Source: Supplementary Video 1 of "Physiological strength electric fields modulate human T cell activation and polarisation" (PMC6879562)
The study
The authors expose primary human T lymphocytes, isolated from the blood of healthy volunteers, to direct current electric fields (EFs) of strengths like those measured in wounded skin or airway epithelium. They test what the fields do to cell behaviour and immune functions.

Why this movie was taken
It is part of the migration assay. Lymphocytes were plated on fibronectin in a chamber at 37 °C on an inverted microscope. There is no fluorescent marker; the images are greyscale transmitted light and look like phase contrast. Three fields are stacked, as labelled: no EF (top), 50 mV/mm (middle), 150 mV/mm (bottom). The methods place the cathode on the left and the anode on the right, with the field axis horizontal; the frames do not mark the electrodes. One image every 30 s, 31 frames; the printed clock runs from 00:00 to 15:00 (min:s). Scale bar 100 µm.

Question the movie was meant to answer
Does an applied electric field affect whether, in which direction and how fast T lymphocytes move, and does field strength matter?

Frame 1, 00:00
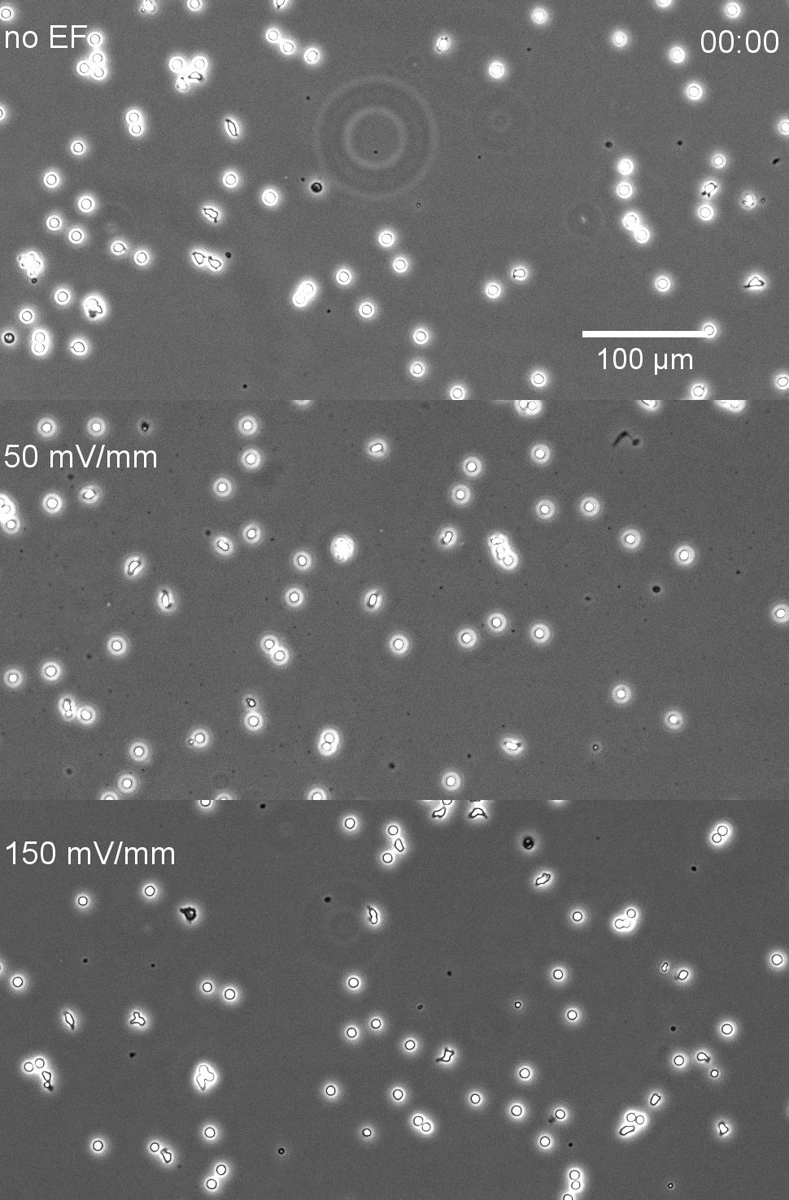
These are primary human T lymphocytes settled on fibronectin, a matrix protein they grip through integrins such as α4β1 and α5β1. In other work, a resting T cell is a stiff sphere covered in microvilli. When it becomes motile it breaks symmetry: actin polymerisation pushes out a leading edge, and myosin II contracts the rear into a uropod, giving fast amoeboid crawling of several micrometres per minute. Chemokine gradients normally orient that axis. The experiment asks whether a wound-strength electric field can do so instead, perhaps by redistributing charged membrane proteins or biasing front signalling such as PI3K. Earlier studies reported lymphocytes moving toward the cathode, which would be leftward here.

At time zero most cells in all three populations are round and phase-bright with smooth outlines, so they are intact but unpolarised. A minority are already elongated or irregular, with angular fronts or drawn-out ends, and are probably the motile fraction. Their long axes point in varied directions, with no obvious shared alignment even at 150 mV/mm. Some cells touch in pairs or clumps, which may hinder crawling, and the few dark, shrunken bodies are probably dead cells. The middle field's different focus makes its cell shapes harder to compare. Motility and direction cannot be judged yet.

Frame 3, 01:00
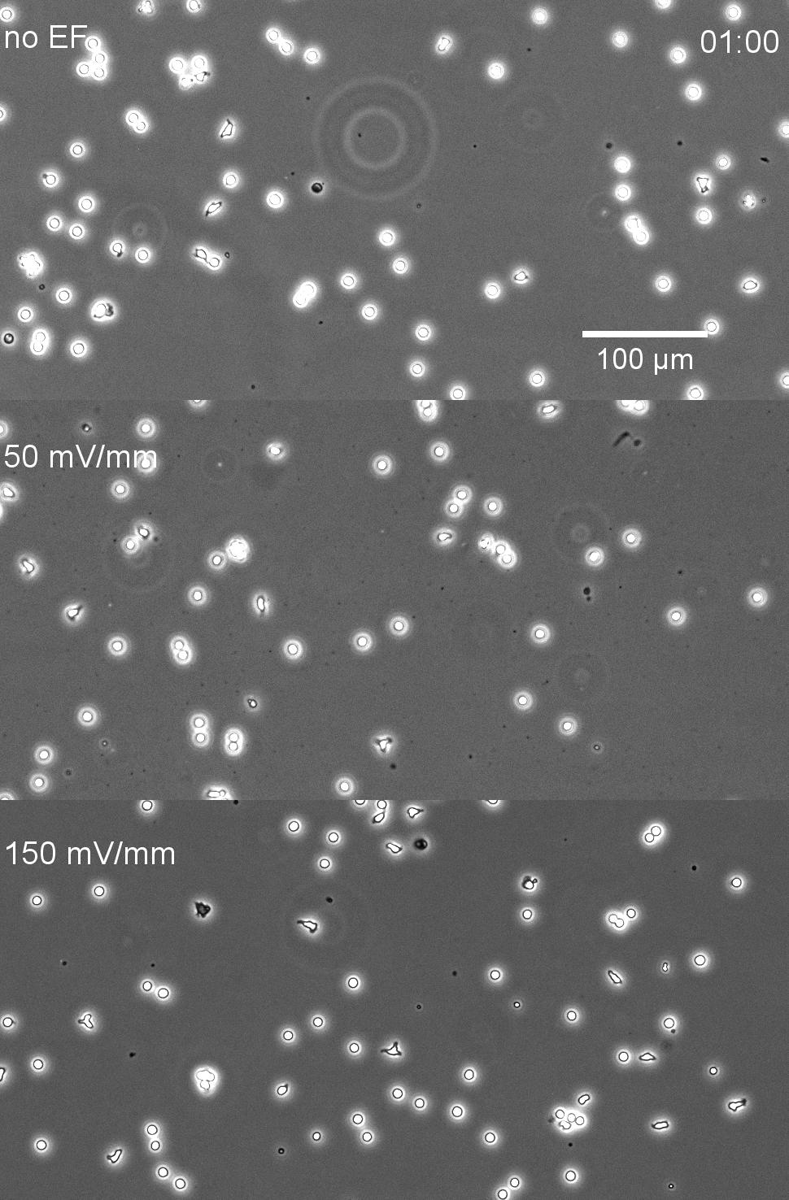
In both fields most cells are being carried toward the cathode side, but this first minute looks more like passive transport than crawling. At 50 mV/mm, round and irregular cells alike shift about 80 µm, several times faster than typical T-cell crawling, and cover about twice as much ground in the second 30 s as in the first. The round cells keep their outlines and spacing, with no visible leading edge or uropod. Some cells and debris stay put, ruling out a stage shift and suggesting stronger adhesion.

At 150 mV/mm many cells move about 40–50 µm, so displacement does not rise with field strength. A round, dark, probably dead cell goes nearly twice as far there, which needs no motility. Electro-osmotic or pressure-driven flow past loosely attached cells is a likely cause; electrophoresis of negatively charged cells alone should push them toward the anode.

One ragged, phase-dark cell at 150 mV/mm does the opposite. It advances about 10 µm toward the anode side, against the drift, progressing in both half-minutes as its outline changes, so it is probably alive and crawling.

Irregular cells still remodel their edges in all three fields, probably through active actin. Without a field, most cells move only a few micrometres, with no comparable drift.

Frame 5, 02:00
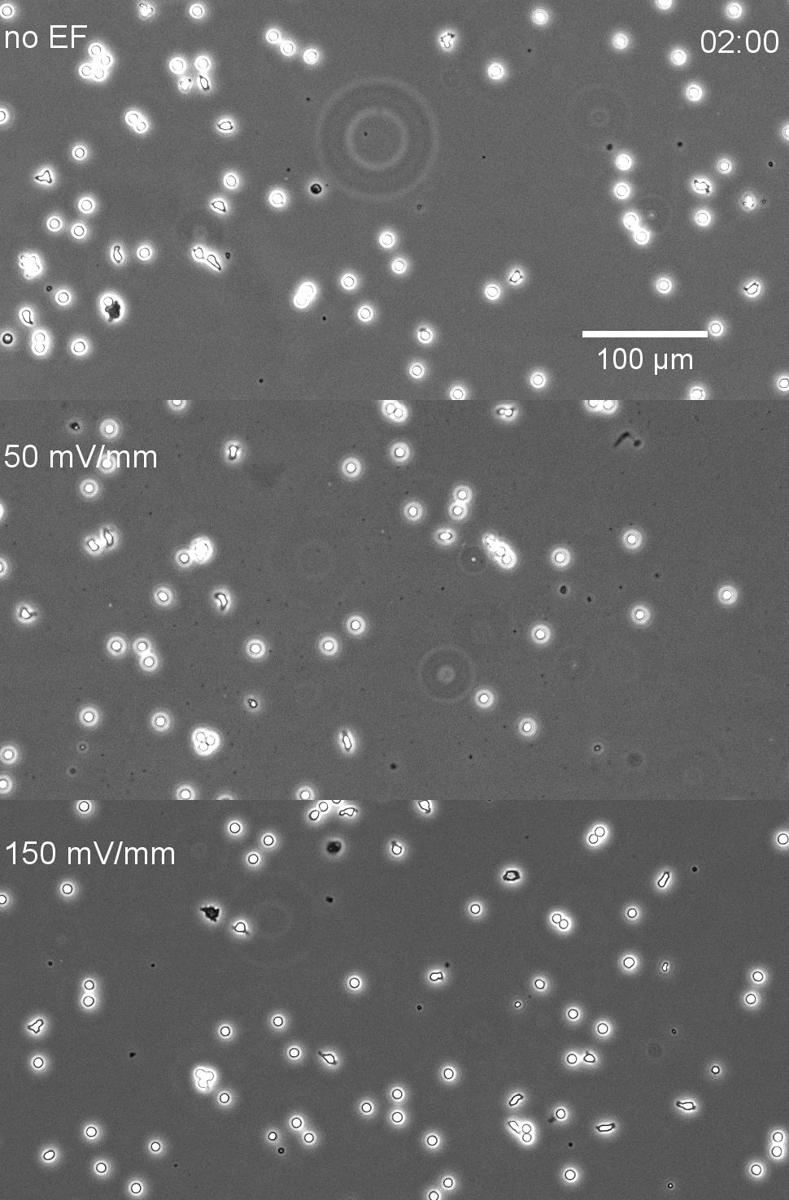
Drift toward the cathode side still dominates in both fields, and the changing rates support passive transport over crawling. At 50 mV/mm most moving cells now cover only about 30 µm, against about 80 µm in the first minute, slowing slightly within the interval. At 150 mV/mm many still cover 40–60 µm, so the order of the two fields has reversed. A fade under constant voltage fits settling pressure-driven flow better than steady electro-osmosis. Round and irregular cells travel alike, and the round, dark, probably dead cell at 150 mV/mm again goes farthest, about 70 µm. Well-attached cells stay put; at 50 mV/mm a drifting pair runs into one and forms a trio.

Without a field, several round cells become angular or elongated while shifting only a few micrometres, so symmetry breaking needs no field. One cell flattens into a ragged, phase-dark shape, probably through integrin-supported spreading. The ragged dark cell at 150 mV/mm looks similar and gains another 7 µm toward the anode side against the drift, so it is more likely a spread, crawling cell than a dead one.

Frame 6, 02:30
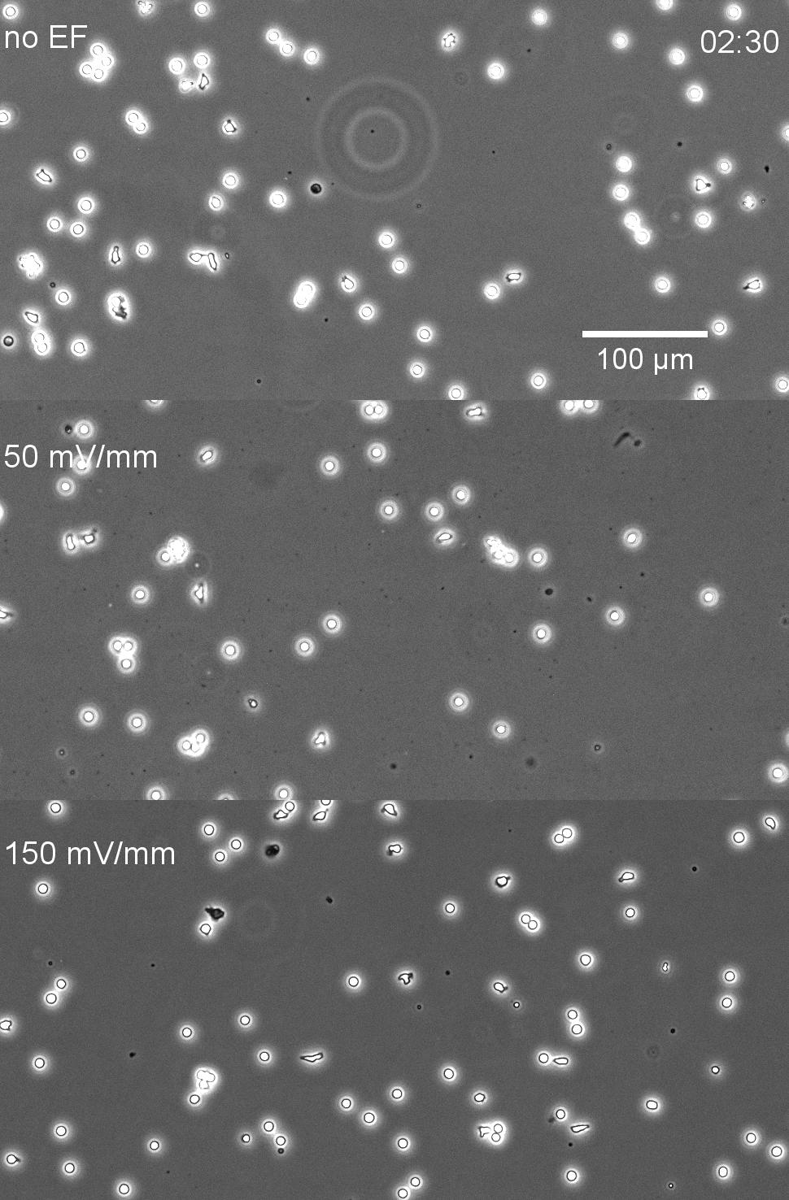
Transport toward the cathode side continues in both fields, but it is no longer fading at 50 mV/mm. Moving cells there travel about 20 µm in this half-minute, slightly faster than the previous minute's average, so a settling pressure flow cannot be the whole explanation; steady electro-osmosis remains possible. At 150 mV/mm most mobile cells cover 20–30 µm, and the round, dark, probably dead cell about 50 µm.

Adhesion appears to decide which cells travel. At 50 mV/mm, one member of a touching pair drifts off while its partner stays, and another pair runs into a fixed round cell, forming a new trio. Round shape therefore does not mean loose attachment.

Irregular cells drift about as far as round ones while changing shape, so their actin activity adds no clear directed speed. Without a field, one round cell becomes angular while another, angular before, rounds up. The ragged cell that had flattened regains brightness, so its spreading may be transient.

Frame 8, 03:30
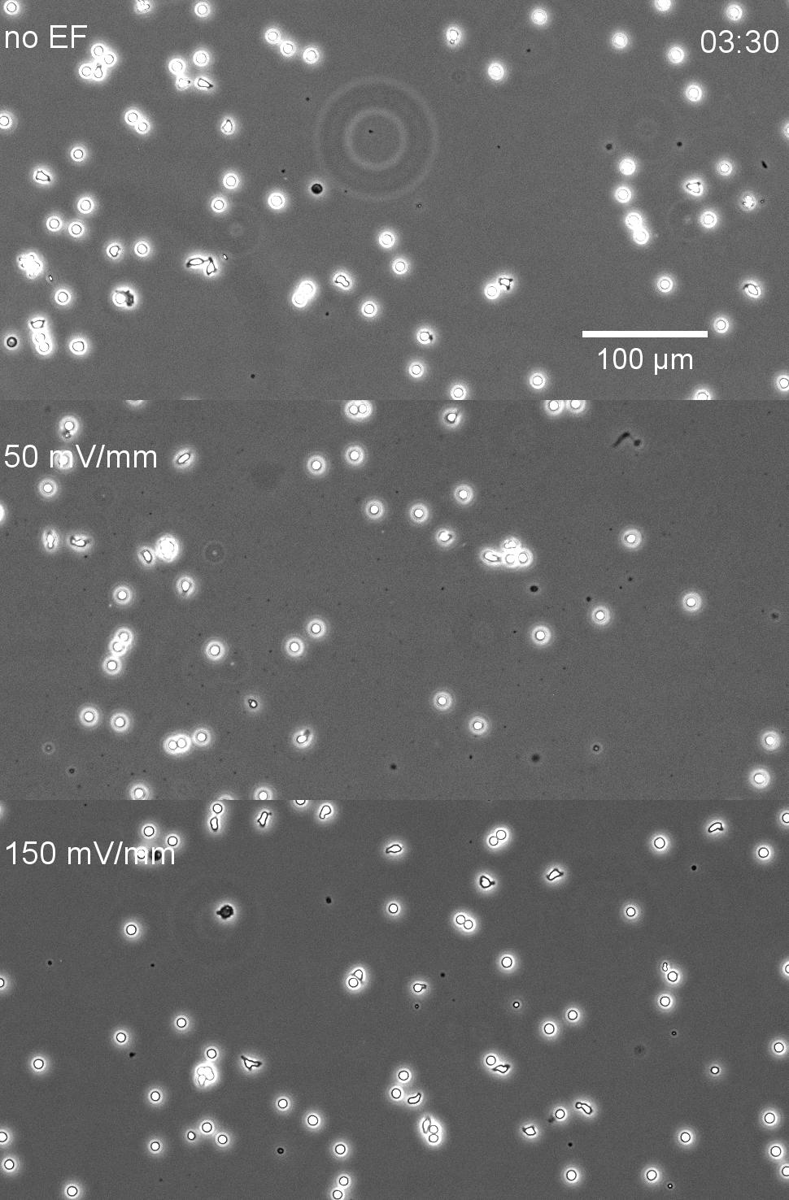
The two fields now differ clearly: mobile cells at 150 mV/mm travel about 45–65 µm toward the cathode side, against 10–20 µm at 50 mV/mm. The 50 mV/mm drift has dropped well below its last rate, so its apparent recovery in the 02:30 note was brief. A drift this much stronger at the higher field fits electro-osmosis, which scales with voltage; the early surge at 50 mV/mm was probably a decaying pressure flow.

Passive transport still explains most of the movement, because smooth round cells travel as far as reshaping ones and the round dark cell covers about 95 µm. At 150 mV/mm, an elongated cell becomes three-pointed while drifting at nearly its round neighbour's pace. Another irregular cell elongates in place, so actin remodelling alone does not carry it cathodally. Adhesion still decides who leaves: the ragged dark cell loses its round partner to the drift, and itself shifts several micrometres toward the anode side.

Without a field, cells change shape and shift only a few micrometres in varied directions.

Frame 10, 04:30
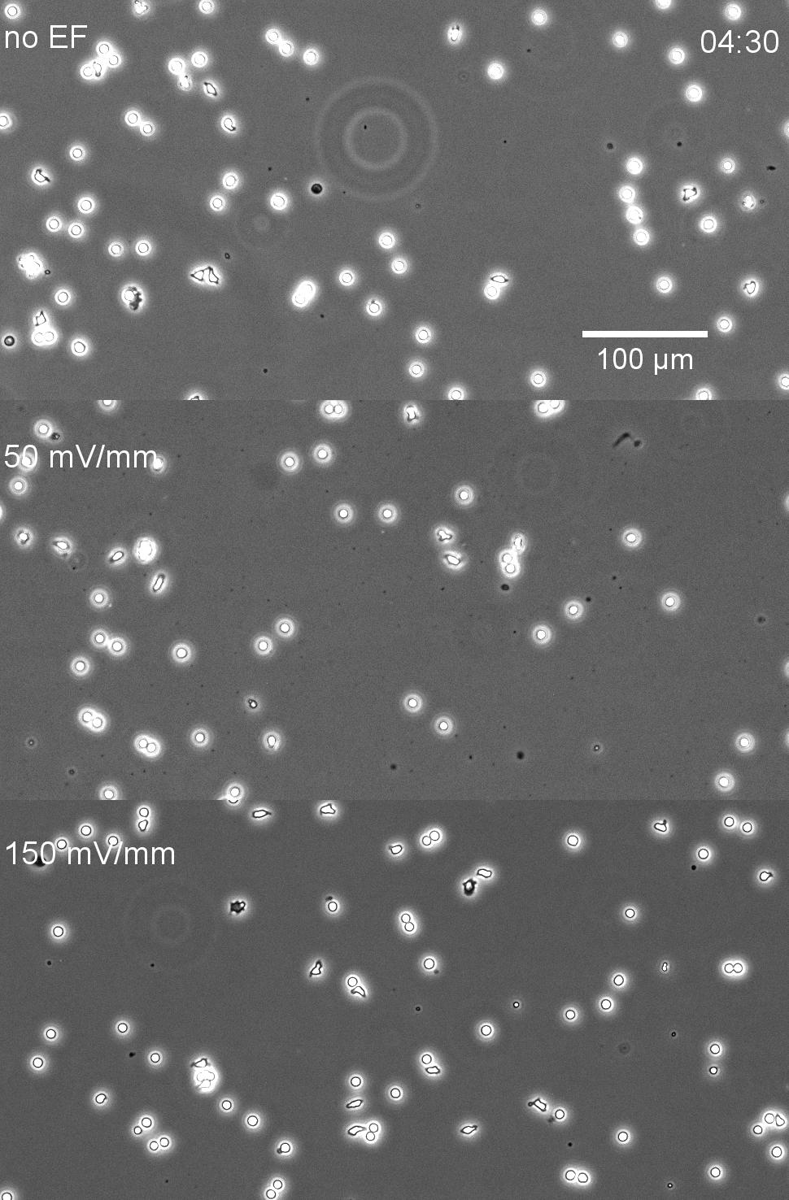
Drift toward the cathode side still dominates in both fields. Mobile cells at 150 mV/mm keep a steady pace, mostly 40–55 µm, whereas those at 50 mV/mm travel 20–28 µm and roughly double their speed within the interval. The higher field still carries cells farther, but this rebound weakens the 03:30 idea of a simple decaying pressure flow at 50 mV/mm; unsteady flow probably still adds to any electro-osmosis.

Adhesion can change while cells drift. At 150 mV/mm, an irregular cell flattens, turning phase-dark, and moves only about 12 µm, probably as integrin contacts form; a drifting elongated neighbour then runs into it. A fixed round cell loses one irregular partner and catches another.

The ragged dark cell shifts another 9–10 µm toward the anode side, against the drift and in both half-minutes. This suggests active crawling and a living cell, though one cell cannot establish directional preference. Without a field, the ragged cell flattens again and cells shift only a few micrometres.

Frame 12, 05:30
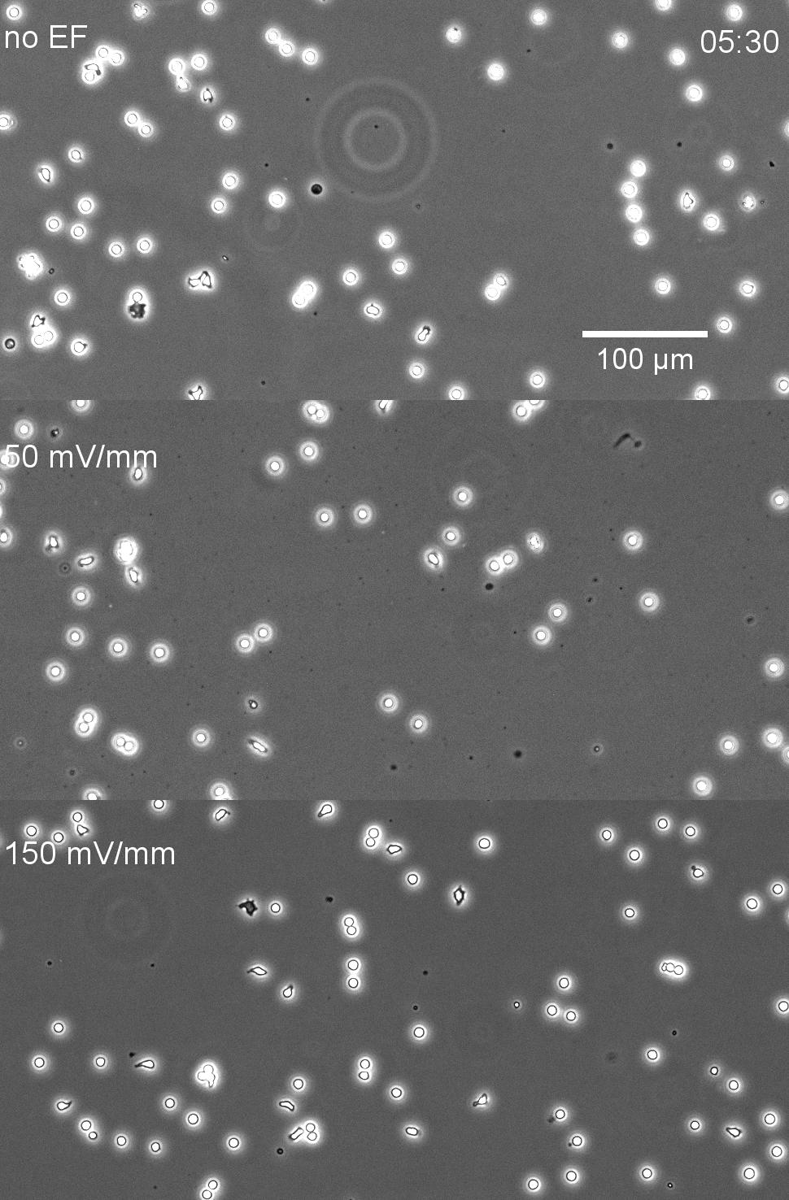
Fluid-like transport toward the cathode side still dominates, and its timing at 50 mV/mm now argues strongly for unsteady flow. Loosely held cells there nearly stall for 30 s, moving about 1–6 µm, then cover about 13–16 µm in the next. Separate round cells change pace together, as a shared current would make them do. Mobile cells at 150 mV/mm keep an even pace, mostly 43–54 µm in total.

Adhesion remains dynamic at 150 mV/mm. The flattened cell shifts about 11 µm, while the elongated neighbour that hit it rounds up and drifts past. An irregular cell leaves a fixed clump, and a drifting pair catches a small attached cell.

The ragged dark cell advances another 9 µm toward the anode side. At 50 mV/mm, an irregular cell also leaves its partners and moves about 13 µm that way, mostly during the lull, probably by crawling. Two such cells cannot establish a directional preference.

Without a field, one round cell elongates and a pointed one rounds up, with little displacement.

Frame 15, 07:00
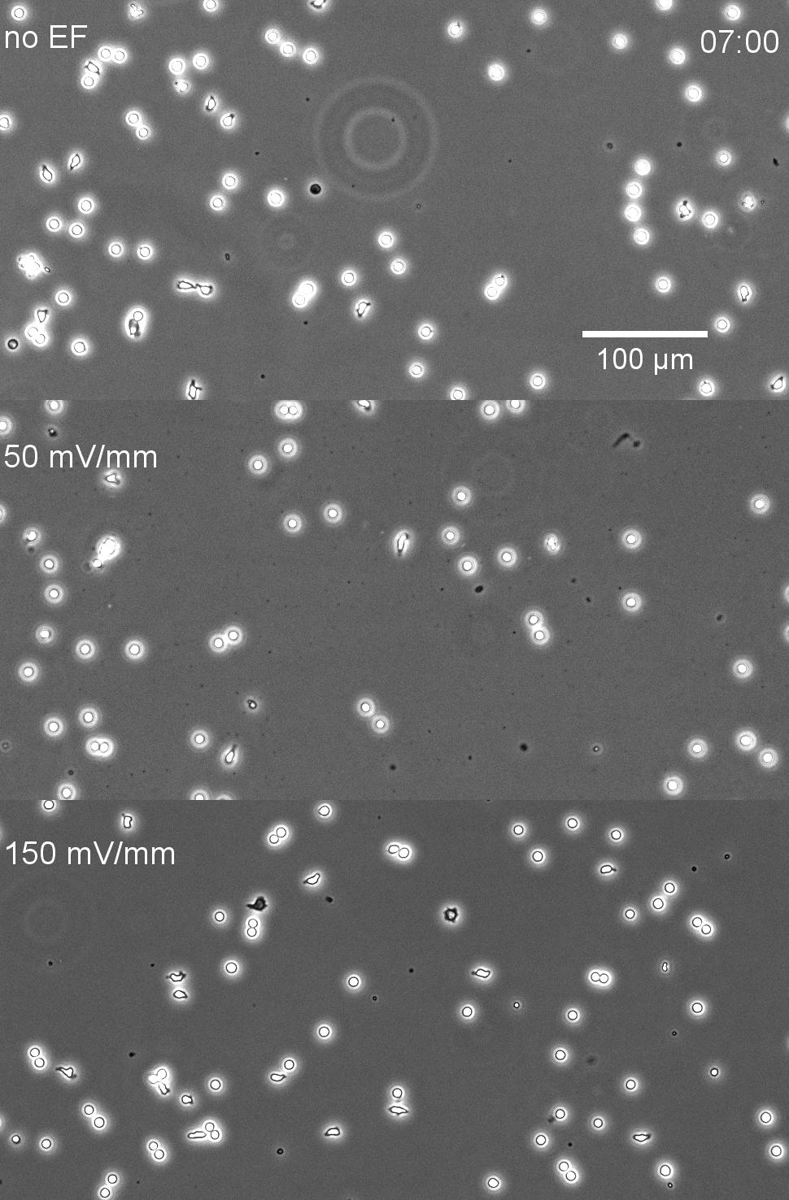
The cells still drift passively toward the cathode side, and 50 mV/mm repeats its stall and surge. Round cells there move about 0–5 µm in the first half-minute, 6–7 µm in the second and 13–17 µm in the third. An elongated cell keeps much the same timing, so its actin remodelling does not set its pace. At 150 mV/mm the drift stays even, mostly 57–80 µm in total.

Adhesion still decides who travels, and it can fail late. At 150 mV/mm a clump that had been anchored since the start breaks free and is then carried at close to single-cell pace. One member of a round pair leaves while the other stays, and a stationary irregular cell catches a drifting round cell.

The cell that flattened at 04:30 becomes ragged and phase-dark and holds against the drift, moving about 16 µm almost straight across the field and losing only about 5 µm to the cathode side; spreading and integrin grip probably support this. The original ragged dark cell gains another 9 µm toward the anode side. At 50 mV/mm an irregular cell also advances about 14 µm that way, even during the surge, which suggests crawling. Without a field, several round cells elongate, the flattened ragged cell brightens again, and displacements remain small.

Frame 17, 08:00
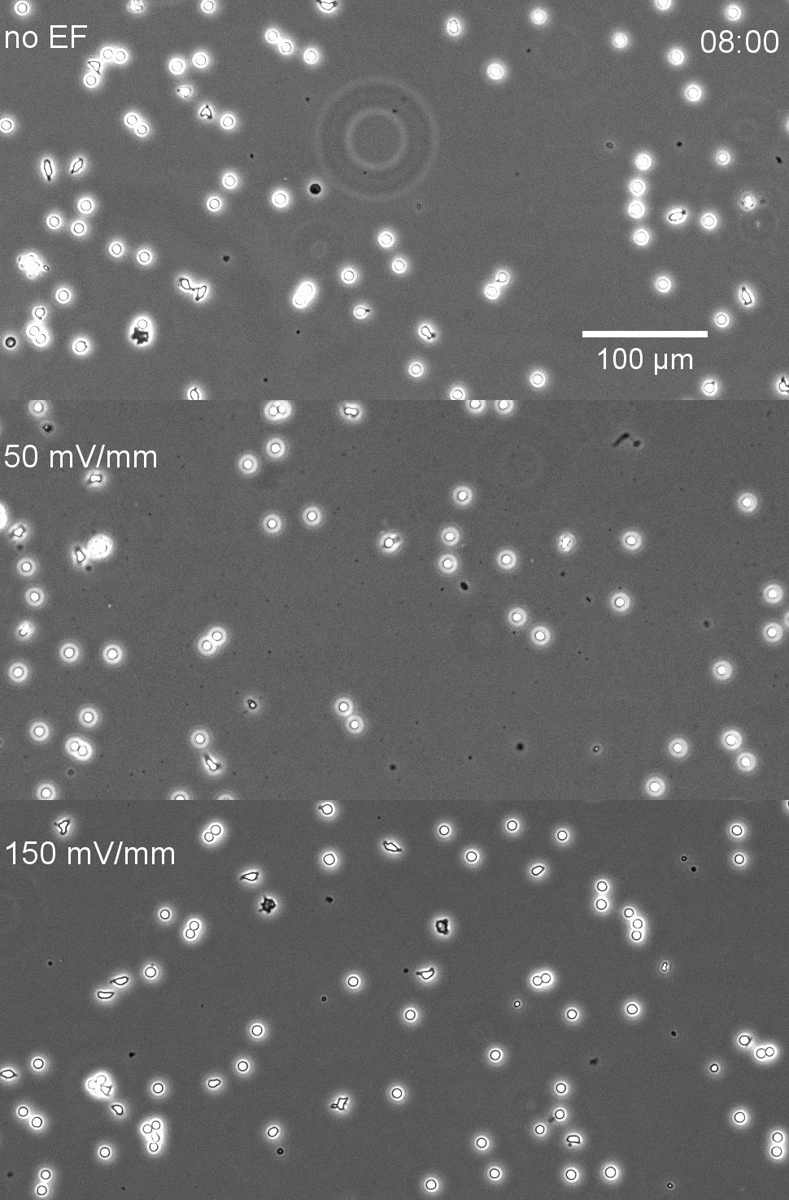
Adhesion rather than cell shape again separates cells that stay from cells that drift. At 150 mV/mm two touching pairs split in opposite ways. In one, the irregular cell holds and elongates while its round partner travels about 60 µm toward the cathode side; in the other, the round cell holds and the irregular one leaves. One irregular cell rounds up en route without losing speed, and a clump drifts about 48 µm, like single cells, as expected of passive transport.

At 50 mV/mm the surge eases: freely moving cells cover roughly 9–12 µm, then 3–8 µm, so the flow is still unsteady. One irregular cell nevertheless advances another 11 µm toward the anode side in even steps, probably by crawling. At 150 mV/mm the original ragged dark cell gains 7 µm that way while its protrusions change, but the second moves obliquely, partly cathodally, so spread cells share no consistent direction.

Without a field, a cell flattens into a ragged, phase-dark shape again, so this spreading needs no field.

